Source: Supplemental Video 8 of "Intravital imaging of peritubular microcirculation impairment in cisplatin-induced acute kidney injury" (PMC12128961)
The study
The authors image the exposed left kidney of living, anaesthetised male mice with a video-rate laser scanning confocal microscope, to measure blood flow in the peritubular capillaries (the small vessels around the kidney tubules) and to follow leukocytes after cisplatin (20 mg/kg, intraperitoneal).

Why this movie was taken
It tests an anti-CD11b antibody, described as functionally deactivating neutrophils. Three panels, left to right: PBS + IgG (no cisplatin, control antibody), Cis + IgG (cisplatin, control antibody), Cis + CD11b (cisplatin, then anti-CD11b antibody 24 h later). All are LysM-GFP/+ mice; green is labelled LysM and is used to show LysM+ cells, which include neutrophils. Blue (label printed in cyan) is TMR-dextran, injected intravenously to show perfused vessels. Tubules can also autofluoresce, so not all signal is a marker. The printed clock runs from 0.000 to about 29.6 s. No scale bar is visible; the time after cisplatin is not stated for this movie.

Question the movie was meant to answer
How does the injected dextran fill the peritubular capillaries over time in each of the three groups, and does anti-CD11b treatment make a difference?

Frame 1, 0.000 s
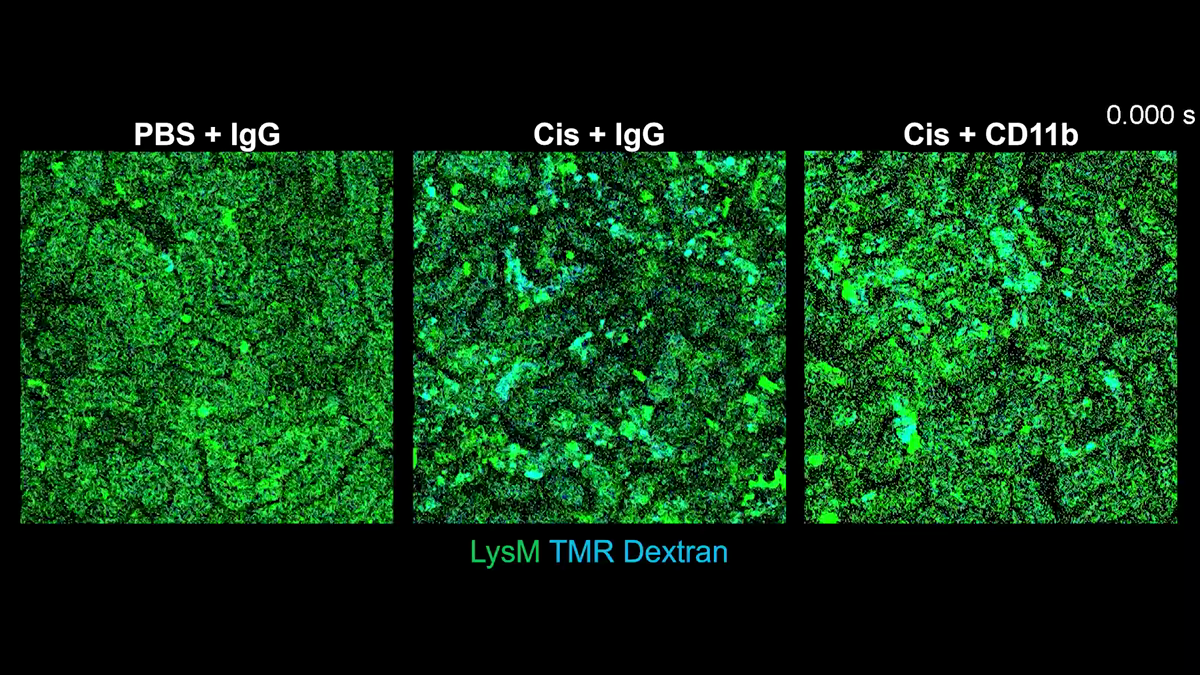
The renal cortex here is a bed of tightly packed tubules, with peritubular capillaries threading through the thin seams between them. These capillaries receive blood that has already passed through the glomeruli, via the efferent arterioles, so they run at low pressure. They oxygenate the tubule epithelium and take back what it reabsorbs. Cisplatin is known to injure tubule cells, especially proximal ones, and to draw in leukocytes. Neutrophils use CD11b, part of the integrin Mac-1, to adhere to and crawl on inflamed endothelium, so adherent cells could plausibly narrow or plug these capillaries. The dextran bolus will test whether blocking CD11b restores plasma flow.

The bolus has not visibly arrived: in all three kidneys the seams between tubules are still mostly dark, with no connected network of dextran. The control tissue holds only scattered, compact LysM+ cells over a diffuse haze, probably tubule autofluorescence and noise. Both cisplatin kidneys contain many more bright bodies, often clustered, and anti-CD11b has not cleared them from this field. Some are probably LysM+ leukocytes, but many also signal in the dextran channel before filling. Those could be autofluorescent injured tubule material or, less likely, earlier tracer, so they should count neither as perfusion nor as neutrophils.

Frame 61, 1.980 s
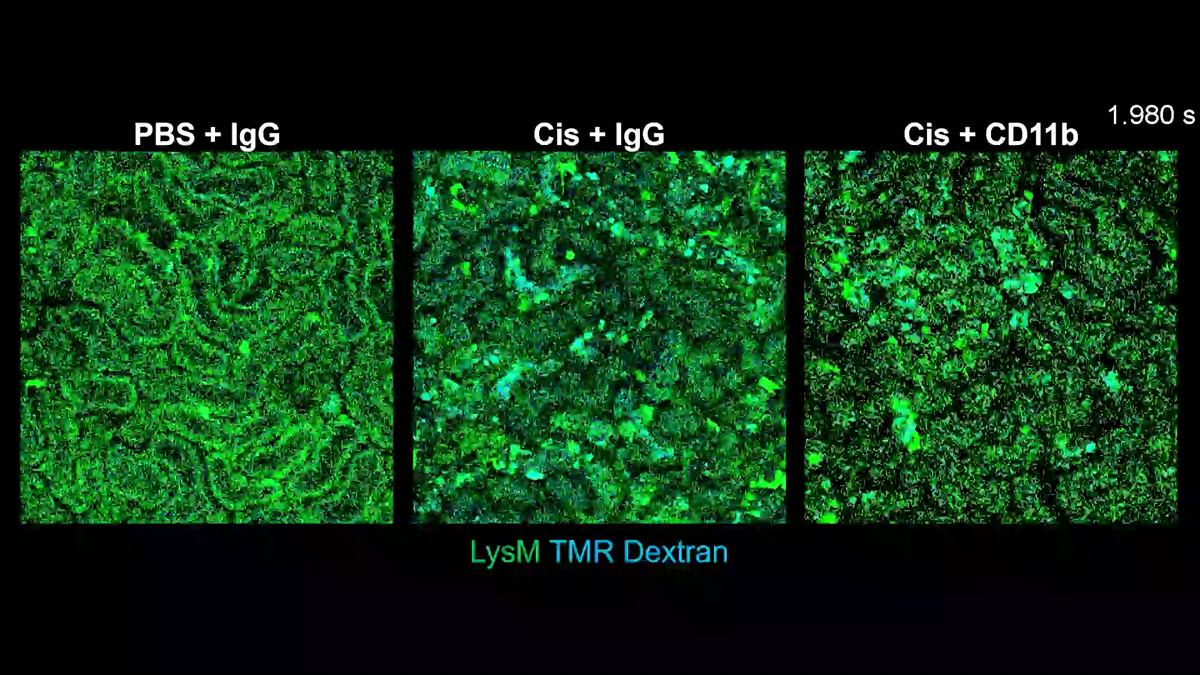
No dextran has visibly reached the cortical capillaries in any group. The seams between tubules remain dark, so the tracer is probably still on its way through the heart, lungs and renal arteries, and the groups cannot yet be compared for flow.

In the control kidney, the tubule walls now stand out around darker centres, probably lumens. This is not capillary filling, because it lacks the dextran signal and comes and goes, most likely as breathing shifts the imaged depth.

The large bright clusters in both cisplatin kidneys hold their places, so they are arrested leukocytes, autofluorescent tubule material, or both. A few compact LysM+ bodies in the anti-CD11b kidney do move. One leaves a seam after about 0.7 s. Another appears beside a cluster at about 1.6 s, shifts into the adjoining broad dark seam within 0.3 s and stops. Neutrophils typically crawl only micrometres per minute, so such a quick step fits a cell carried by flow and then caught, probably inside a vessel. It shows that some cells there are not fixed, not that anti-CD11b released them.

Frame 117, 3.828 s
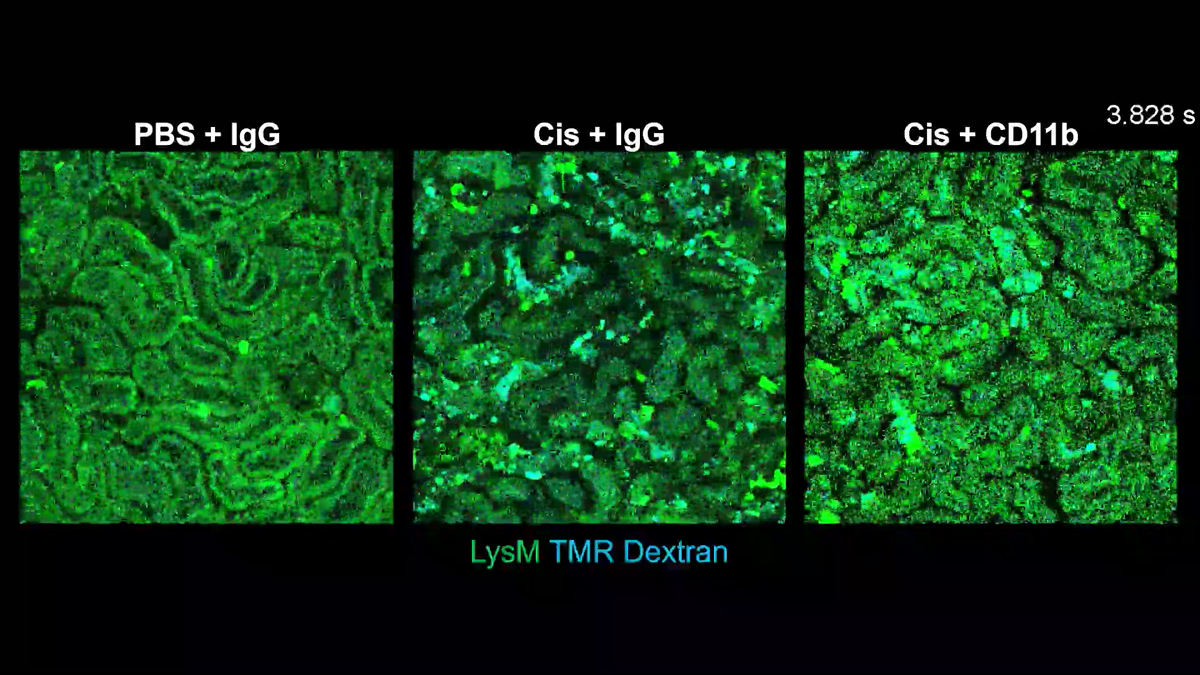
The peritubular capillaries still carry no visible dextran in any of the three kidneys, so no difference in flow can be read yet. The seams between tubules now show as a dark, branching network, probably unfilled capillaries and interstitium. The anti-CD11b kidney brightens at the end of the interval, but its tubules brighten in the LysM channel while the seams stay dark. That is not plasma arriving; it is more likely a shift in focus or signal level.

The diffuse haze noted earlier now resolves into tubule epithelium in all three groups, which supports autofluorescence as its source. In the control kidney, the pale walls and darker centres alternate with a more uniform look several times within two seconds, fitting breathing-driven depth changes rather than lumens opening and closing.

The bright clusters in both cisplatin kidneys again keep their places. They remain stationary with or without anti-CD11b, but whether they obstruct flow cannot be judged before tracer arrives.

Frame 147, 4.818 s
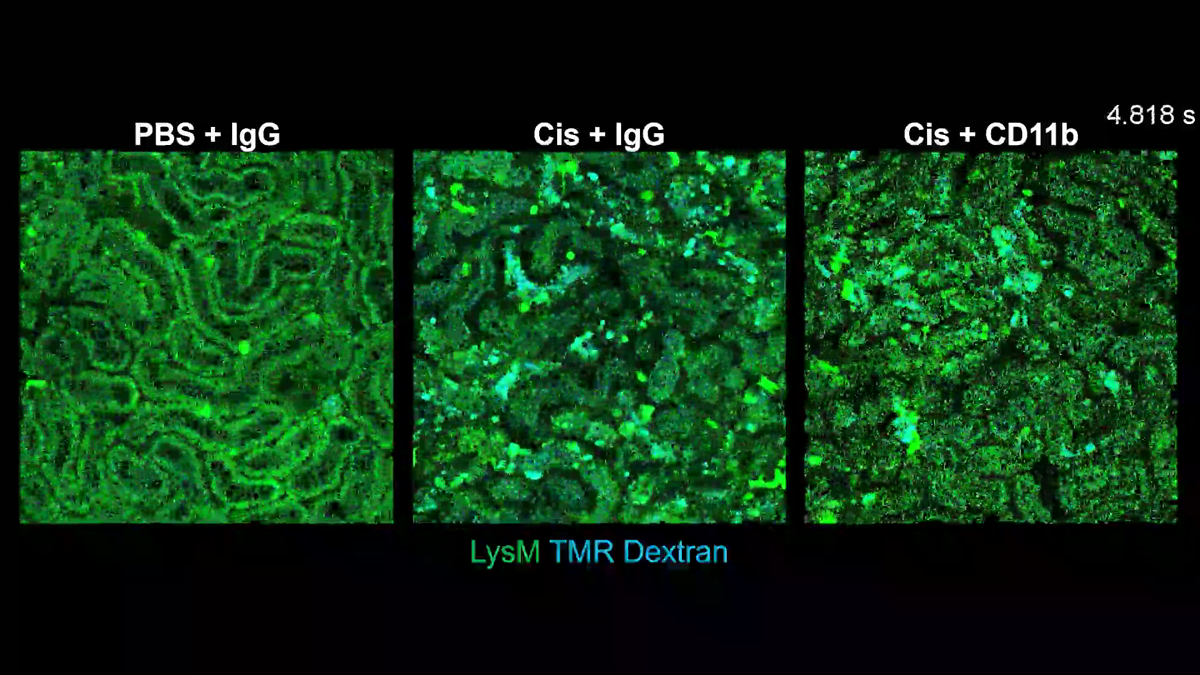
The dextran front has still not visibly reached the peritubular capillaries: in all three kidneys the seams between tubules stay dark, including the broader ones now distinct in the anti-CD11b kidney. In mice an intravenous bolus generally reaches the kidney within seconds, but the moment of injection relative to this clock is not given, so the wait says nothing yet about resistance to flow.

The anti-CD11b tissue dims, partly recovers and dims again within the second. Plasma tracer entering capillaries should build up along connected vessels rather than rise and fall across the tubules, so this supports the earlier reading of a shift in focus or signal level. Control tubule walls likewise sharpen, blur and sharpen again, consistent with breathing motion.

The bright clusters in both cisplatin kidneys keep their arrangement through these swings, so they are fixed within the tissue. Their identity, and any effect on flow, remain unresolved.

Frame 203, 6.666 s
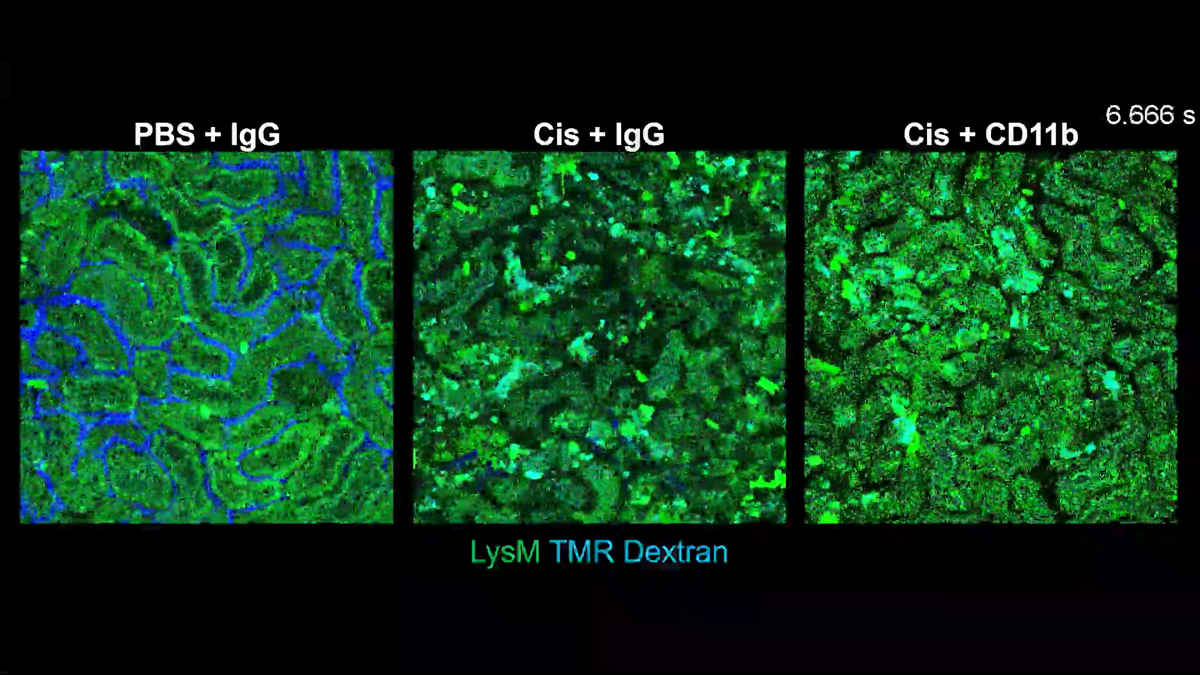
The dextran bolus has reached the control kidney, and its peritubular capillaries fill quickly. Tracer appears first in a broad vessel at about 5.1 s, then within 0.3 s in several separate segments, which join into a mesh around most tubules by 6.7 s. The scattered starts suggest plasma entering from several efferent arterioles, with links out of the imaged plane, rather than one front crossing the field. Dextran fills the seams noted earlier as dark, confirming that many are capillaries; no filling of the tubule lumens is evident.

In the cisplatin kidney given IgG, only a few short segments fill, starting around 6.1 s. About 0.6 s after its own first tracer, the control already had longer connected runs, so this is an early hint of sparser filling. The anti-CD11b kidney shows no clear capillary dextran yet. These are separate injections, so later arrival alone does not prove greater resistance. The bright clusters still hold their places in both cisplatin kidneys.

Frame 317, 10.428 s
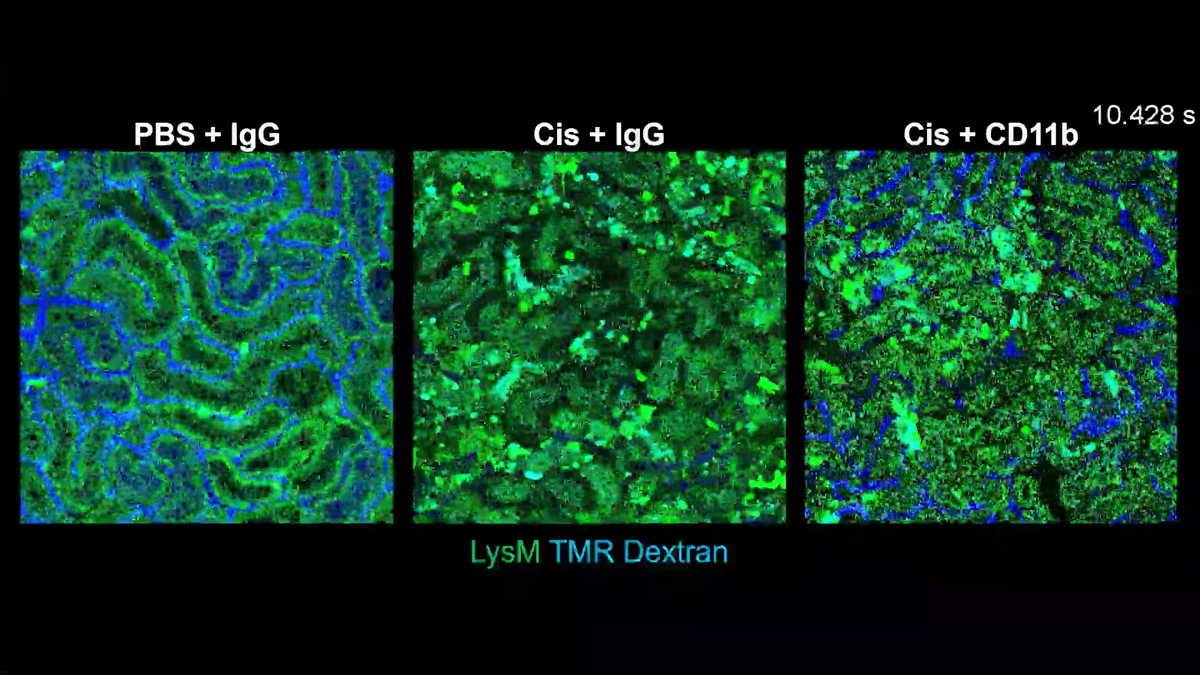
Plasma tracer now enters the anti-CD11b kidney's peritubular capillaries. Faint segments appear at about 7.2 s and more are recruited across the field, including a dense patch that fills only from about 9 s. By 10.4 s about a third of the seams between tubules carry dextran. The control bed is itself still filling, from about half its seams at 6.7 s to about 70% now; three seconds after its first tracer it had reached almost 60%.

The cisplatin kidney given IgG receives only a small, brief pulse. Its few segments brighten together until about 8 s, then fade by 10.4 s without recruiting a network, and never exceed about 3% of the seams. Separate segments rising and falling in step suggest an uneven supply upstream, from the injection or the arteries, rather than plugging of each capillary. That weakens comparison by first arrival, though early coverage is far broader with anti-CD11b.

The bright clusters stay put, and some capillaries fill beside them under anti-CD11b.

In the control, one group of tubules starts collecting dextran at about 8.3–9 s while neighbouring tubules stay dark, which fits filtered tracer entering lumens.

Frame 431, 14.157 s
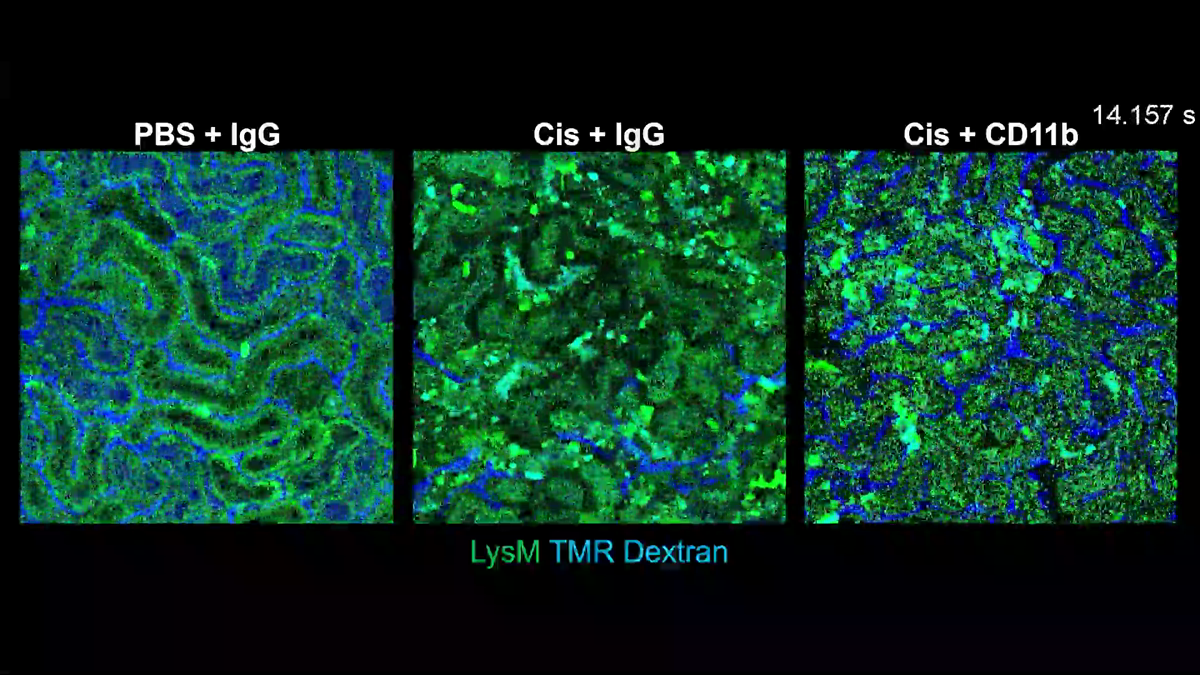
Plasma fills most of the anti-CD11b kidney's visible peritubular bed and the bolus passes its peak. Dextran extends from a central junction into adjoining branches by about 11.7 s, and a long run between neighbouring tubules fills by 12.2 s. Coverage tops out at about 13 s, at roughly 60% of the seams against just over 70% in the control, and the signal is already easing by 14.2 s. A broad seam holding an arrested LysM+ body fills too; another broad gap stays mostly dark.

The cisplatin kidney given IgG gets its main wave only from about 11 s. It refills the segments that carried the earlier faint pulse, now about twice as strongly, and lengthens them into connected runs in one part of the field. Coverage is only about 11% some three seconds into this wave, against about a third at that stage with anti-CD11b. The gap therefore survives allowing for the weak first pulse. Adherent leukocytes, swollen tubules or arteriolar constriction could each raise resistance.

In the control, the first tubules to take up dextran peak at about 12–13 s, roughly three seconds behind the capillaries, while the winding tubules between them remain dark. That order fits filtrate entering early nephron segments.

The bright clusters stay fixed in both cisplatin kidneys.

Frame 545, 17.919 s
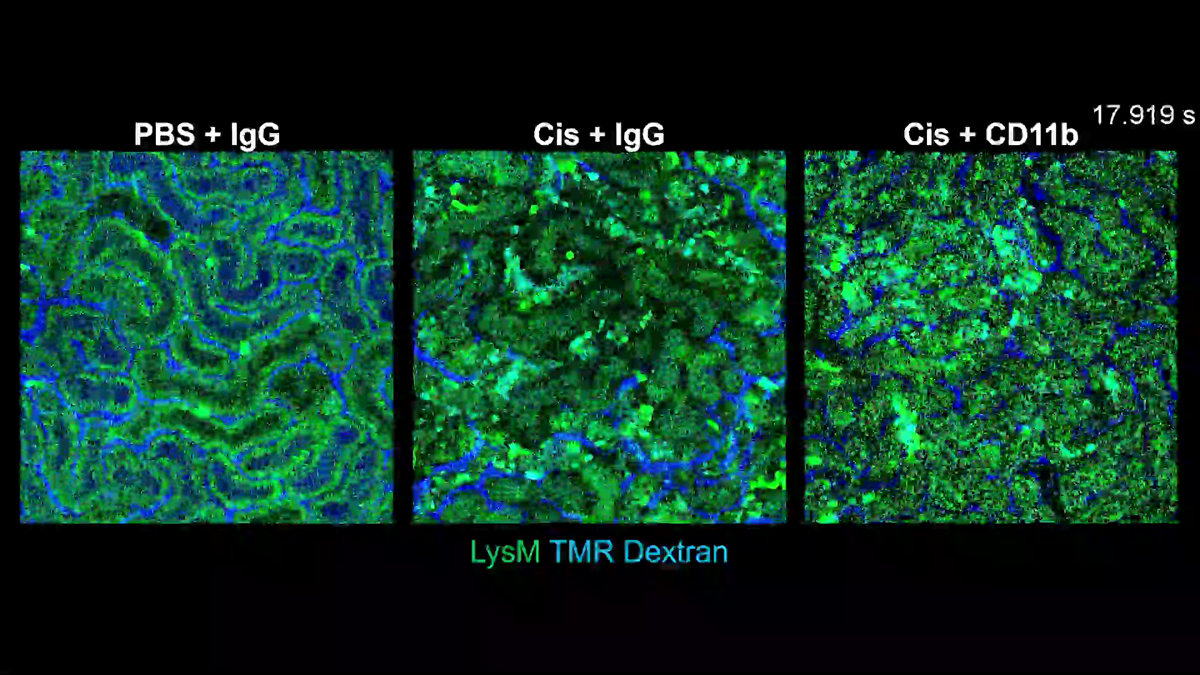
The three kidneys are now in different phases of tracer transit. In the cisplatin kidney given IgG, plasma is still reaching new capillaries: short runs lengthen into loops around neighbouring tubules, and vessels at the opposite edge of the field fill from about 16 s. Coverage roughly doubles, to about a fifth of the seams, but most central seams remain dark, so perfusion is delayed and uneven.

With anti-CD11b, the dextran network goes on fading, to little more than half its peak signal by 17.9 s. The decline runs almost in step across the field, which fits bolus washout rather than closure of individual vessels, so fading is not evidence of lost benefit. The LysM+ body lodged in a broad perfused vessel leaves it at about 14.6–15 s. A similar body lodges in a nearby branch at about 15.2 s and stays. It may be the same cell, but its path was not followed. This is adhesion or trapping that reverses within seconds, while the large clusters hold still.

In the control, the first tubules lose some dextran while others begin to fill from about 15–17 s. Tracer leaving one set of lumens as it enters another fits filtrate flowing down the nephron.

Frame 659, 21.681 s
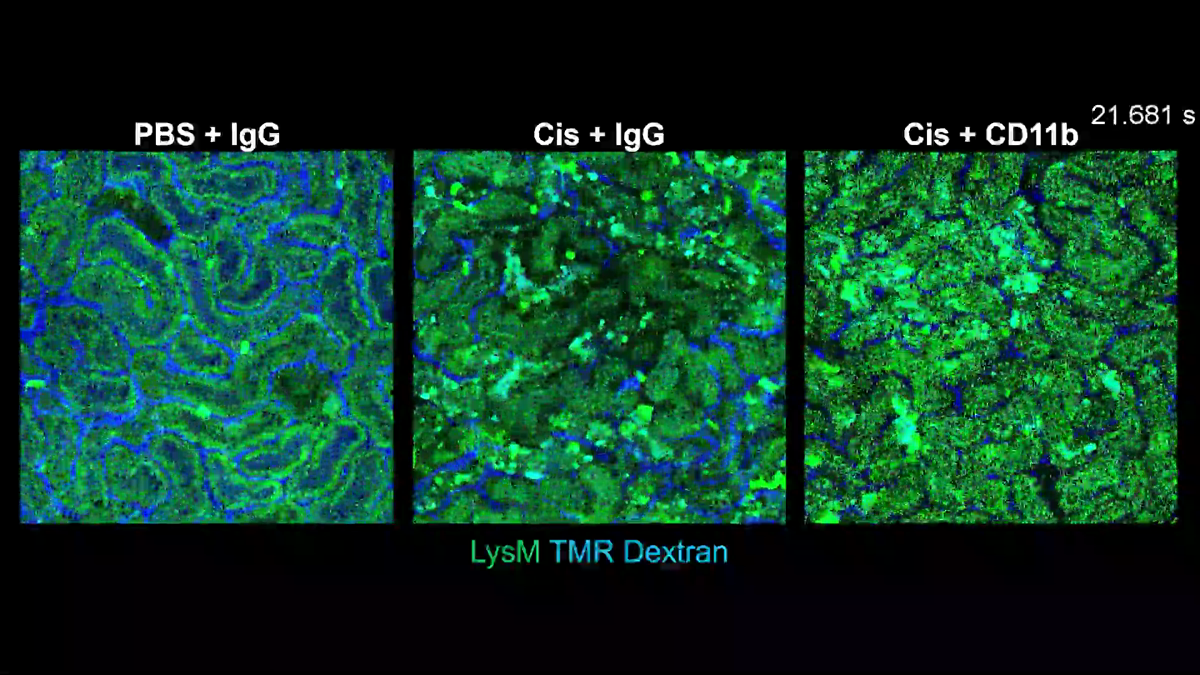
The anti-CD11b kidney continues to lose dextran from its peritubular capillaries, but the decline is slowing. Much of the network filled earlier remains faintly marked, which fits a passing bolus leaving diluted, recirculating tracer better than vessels closing. The control mesh stays strong some 16 s after arrival, so bolus size or shape probably differs between animals, and late brightness is a poor measure of anti-CD11b benefit.

The cisplatin kidney given IgG reaches its widest filling at about 20–22 s, when roughly a quarter of its seams carry dextran. The loops that filled first have been fading since about 17.5 s, while the upper-field vessels that filled later are still gaining, so the wave is leaving its best-perfused paths as it reaches others. Most central seams have never visibly filled, which strengthens the case for regional underperfusion over simple delay, although capillaries outside the focal plane would be missed. The bright clusters remain fixed in both cisplatin kidneys.

In the control, the winding tubules that had stayed dark begin to take up dextran at about 19–21 s. Their signal rises steadily through successive breaths, so this is filtered tracer reaching later-filling segments rather than a change of depth.

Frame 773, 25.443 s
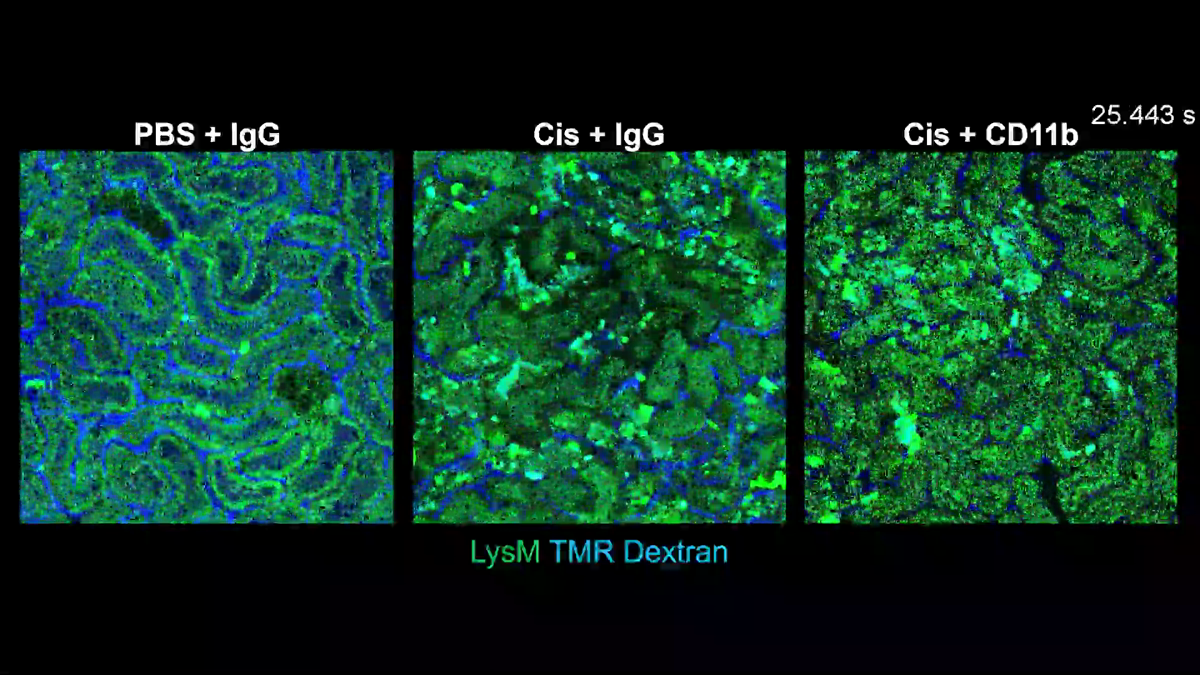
The capillary beds have settled into a slow phase of tracer transit, with little new territory recruited in any kidney. Under anti-CD11b, dextran stays faint but steady while the surrounding LysM-channel signal dims, recovers and dims again. Because vessel signal neither vanishes nor builds with those swings, they are probably optical or motion effects, and the plateau fits diluted, recirculating plasma tracer.

In the cisplatin kidney given IgG, loops near the field's edges are still marked but continue to weaken slowly. The imaged plane drifted around 20–23 s and has since largely returned, yet the first-filled loops have not regained their earlier strength. Their dimming is therefore mainly tracer clearing, not depth. Most central seams remain unfilled about 14 s after the main wave began, which again favours regional underperfusion, from whatever cause.

The control mesh stays continuous while the late-filling winding tubules roughly double their dextran. They do so at every phase of breathing, so filtrate is still arriving in these lumens even though their outlines sharpen and blur. Dim tubules in the two cisplatin kidneys gain almost nothing. The bright clusters have not moved in either cisplatin kidney.

